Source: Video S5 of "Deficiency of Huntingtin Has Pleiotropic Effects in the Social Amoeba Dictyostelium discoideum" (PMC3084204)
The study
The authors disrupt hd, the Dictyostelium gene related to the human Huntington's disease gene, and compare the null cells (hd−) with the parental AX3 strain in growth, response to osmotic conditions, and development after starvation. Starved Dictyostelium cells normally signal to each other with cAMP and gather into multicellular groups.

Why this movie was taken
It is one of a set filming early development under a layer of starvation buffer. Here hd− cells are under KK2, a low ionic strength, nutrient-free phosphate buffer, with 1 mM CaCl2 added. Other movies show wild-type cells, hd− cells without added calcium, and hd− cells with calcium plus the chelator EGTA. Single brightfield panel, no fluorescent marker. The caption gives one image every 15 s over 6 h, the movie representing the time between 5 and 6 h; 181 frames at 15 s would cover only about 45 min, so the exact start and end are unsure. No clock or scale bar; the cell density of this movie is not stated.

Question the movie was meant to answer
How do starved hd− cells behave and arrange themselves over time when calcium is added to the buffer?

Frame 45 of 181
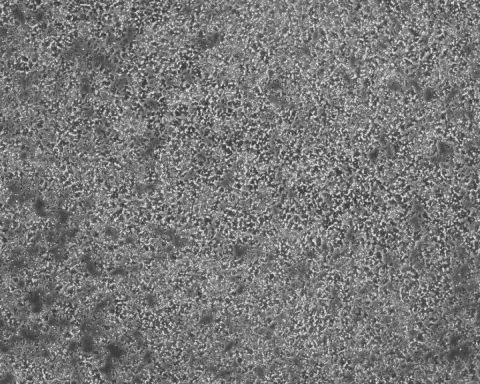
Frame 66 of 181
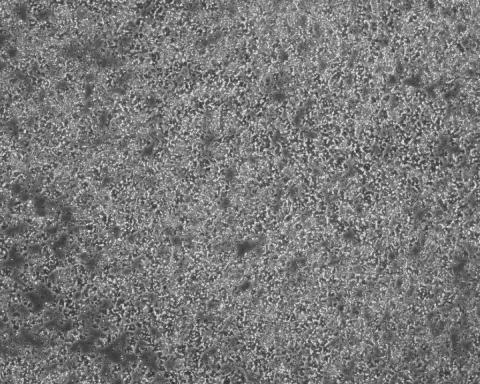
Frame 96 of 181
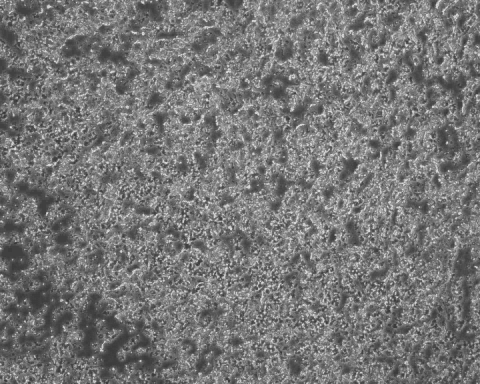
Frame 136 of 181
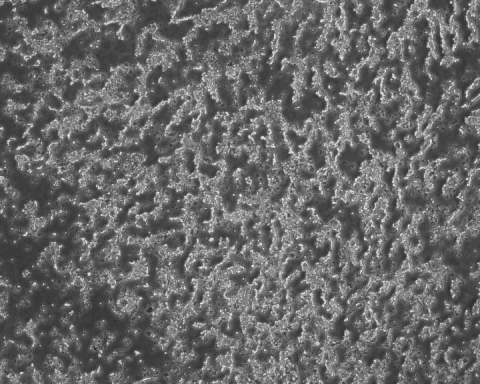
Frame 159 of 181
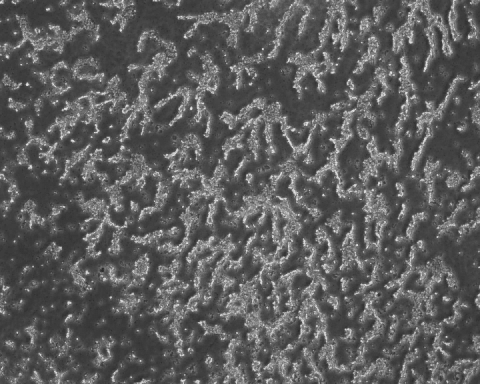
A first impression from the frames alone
A slow front of lawn break-up follows the wave direction, far slower than the waves themselves. The hd− cells do not lose the continuous lawn everywhere at once. Apart from the lower left, sparse from the start, persistent gaps multiply first in the upper right (about frames 73–88). They then spread through the centre and left (about 103–124) and reach the lower middle last, which still holds broad patches at frame 159. A relay wave crosses much of the field in roughly one 11–12 frame cycle, whereas this change takes tens of frames. All regions receive waves at about the same rate, so wave count alone should not create such a delay. Possible causes are a graded density, a graded developmental state, or a rearrangement that spreads through the cells (inference). Cells nearer the source could also gain adhesion earlier, or lose neighbours faster because nobody blocks them ahead.

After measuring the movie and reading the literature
Amoeba layer opens first where territories part
When starving amoebae gather, their continuous layer opens earliest in zones where cells are pulled towards different centres, in both streaming movies; elsewhere in the mutant movie it opens somewhat earlier near the signalling source, which is a real delay but not a clean, very slow front.

Starving Dictyostelium cells relay cAMP waves outward and crawl inward, turning a continuous layer into streams. The first reader saw that calcium-rescued hd- cells do not lose the layer everywhere at once, and proposed a slow front following the waves.

The evidence against comes first. Over the whole field, opening time does not depend on distance from the wave source. Three corners open together at frames 122-124 or earlier, so the upper right is not first. Gaps appear scattered, not behind an edge.

The waves themselves are clear: every 11.5 frames, about 25 pixels per frame, from above the upper right.

The lower left, which the reader set aside, explains the earliest openings. There both wave direction and cell movement reverse: cells at the bottom creep down while the rest of the field creeps up towards the source. It therefore looks like the border between two territories (inference). In wild type the first opening, at the right edge, lies where waves arrive from above and below and cells part. Of the earliest-opening tenth of blocks, 28 of 34 in the mutant and 23 of 32 in wild type fall in the top tenth of divergence measured before break-up. Neighbouring blocks are not independent, so this is two zones in two movies. These zones also start with more gaps, so whether parting or prior thinness causes them is untested. Divergence is not a field-wide rule in the mutant movie (shifted-map p 0.35), and it does not explain the other early corners.

With the lower-left corner left out, a source-side trend appears: 4.0 frames per 100 pixels raw, 8.2 adjusted for starting brightness and gaps, 8-9 in the interior, intervals above zero. Dropping dim margins strengthens it, so lighting is not the cause. As a speed it is 11-12 pixels per frame, about half the wave speed; the raw value equals the wave speed. 'Far slower' is not supported. In wild type the trend is absent raw and present only after adjustment, so it is not shown to be special to hd- cells.

Cell speed does not explain the trend. Density, for which brightness is a weak stand-in, developmental state, adhesion and chance in one field all remain untested.

The paper reports calcium rescue and short, breaking streams; Figure S2B shows the final field, without timing or order. Known work already has waves, then territories and streams. What is left as new is small: a local timing map in one mutant and one wild-type field. Labelled nuclei on uniform lawns covering whole territories would decide.

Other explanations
1. Density or initial gaps alone. For: initial gaps rank with opening time, rho -0.60; gaps plus brightness R2 0.54. Against: the upper right is the brightest region with few gaps (1.928, 0.2%) yet opens with sparser corners; distance survives adjustment. Brightness is a weak density proxy and no cells were counted; 25% as full explanation of the residual trend.
2. Graded developmental state or earlier adhesion near the source. For: residual trend. Against: no marker; in the paper's calcium-free-chelator comparison hd- cells gain no EDTA-resistant contacts by 6 h (Figure 7), but that assay is in suspension and without the rescue. Untested, 25%.
3. Accumulated displacement. For: upper right moves ~0.16-0.18 px/frame against ~0.10-0.12 in mid-field. Against: speed towards source does not rank with opening time outside the corner (rho -0.04) and adds no R2. 10%.
4. A rearrangement spreading cell to cell. Against: gaps open scattered over the field together, not behind an edge. Not tested directly. 10%.
5. Lighting or edge artefact. For: edges are dimmer (ground 55-60 against 65) and open early. Against: the trend is stronger inside a 48 px margin. May explain early edges, not the trend.
6. Chance patchiness in one field: shifted-map p 0.001-0.008, but one field, post hoc mask. 25%.

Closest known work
Nearest opened: PMC2323234 (passages): uniform density, then waves, spiral cores, then territories with streams by ~6.5 h. Same: sequence and territories. Differs: no local opening time. Left as new: only a map of opening time against source distance and divergence, in one mutant and one wild-type field.
PMC10027319 (passages): onset of aggregation coincides with higher wave frequency and lower wave speed. Same: waves slow here too (25 to 18 px/frame in plane fits, the last of poorer fit, R 0.67). Differs: reporter cells; passages read give no opening map.
PMC5874059 (opened): density change negligible during waves, streams later, under flow. Differs: no opening order.
PMC10865387 (passages): proximal cells move in and relay outward to recruit others; general statement only.
PMC3861886 (passage): cells collect into streams; no timing.
PMC6408547, PMC2699541: abstracts only, on where centres and spirals arise.
PMC3084204: source, opened.

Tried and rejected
Contrast-based onset map: noisy (R2 0.11). Raw brightness threshold: made dim edges look early, replaced by flat-fielding on final bare ground. Plane-wave projection: rho about 0 whole field, 0.24-0.36 without the lower left; replaced by circular source. Speed and accumulated movement as predictors: rejected. Divergence as a field-wide predictor in the main movie: failed (p 0.35). Distance bins over the whole field are non-monotonic: 20% bare at 130, 134, 138, 140, then 116 in the furthest bin, which holds the corner. Nine literature searches (titles and abstracts only) found no map of opening time. Not possible here: cell counts, uniform-density lawns, view of the actual source, repeat fields.

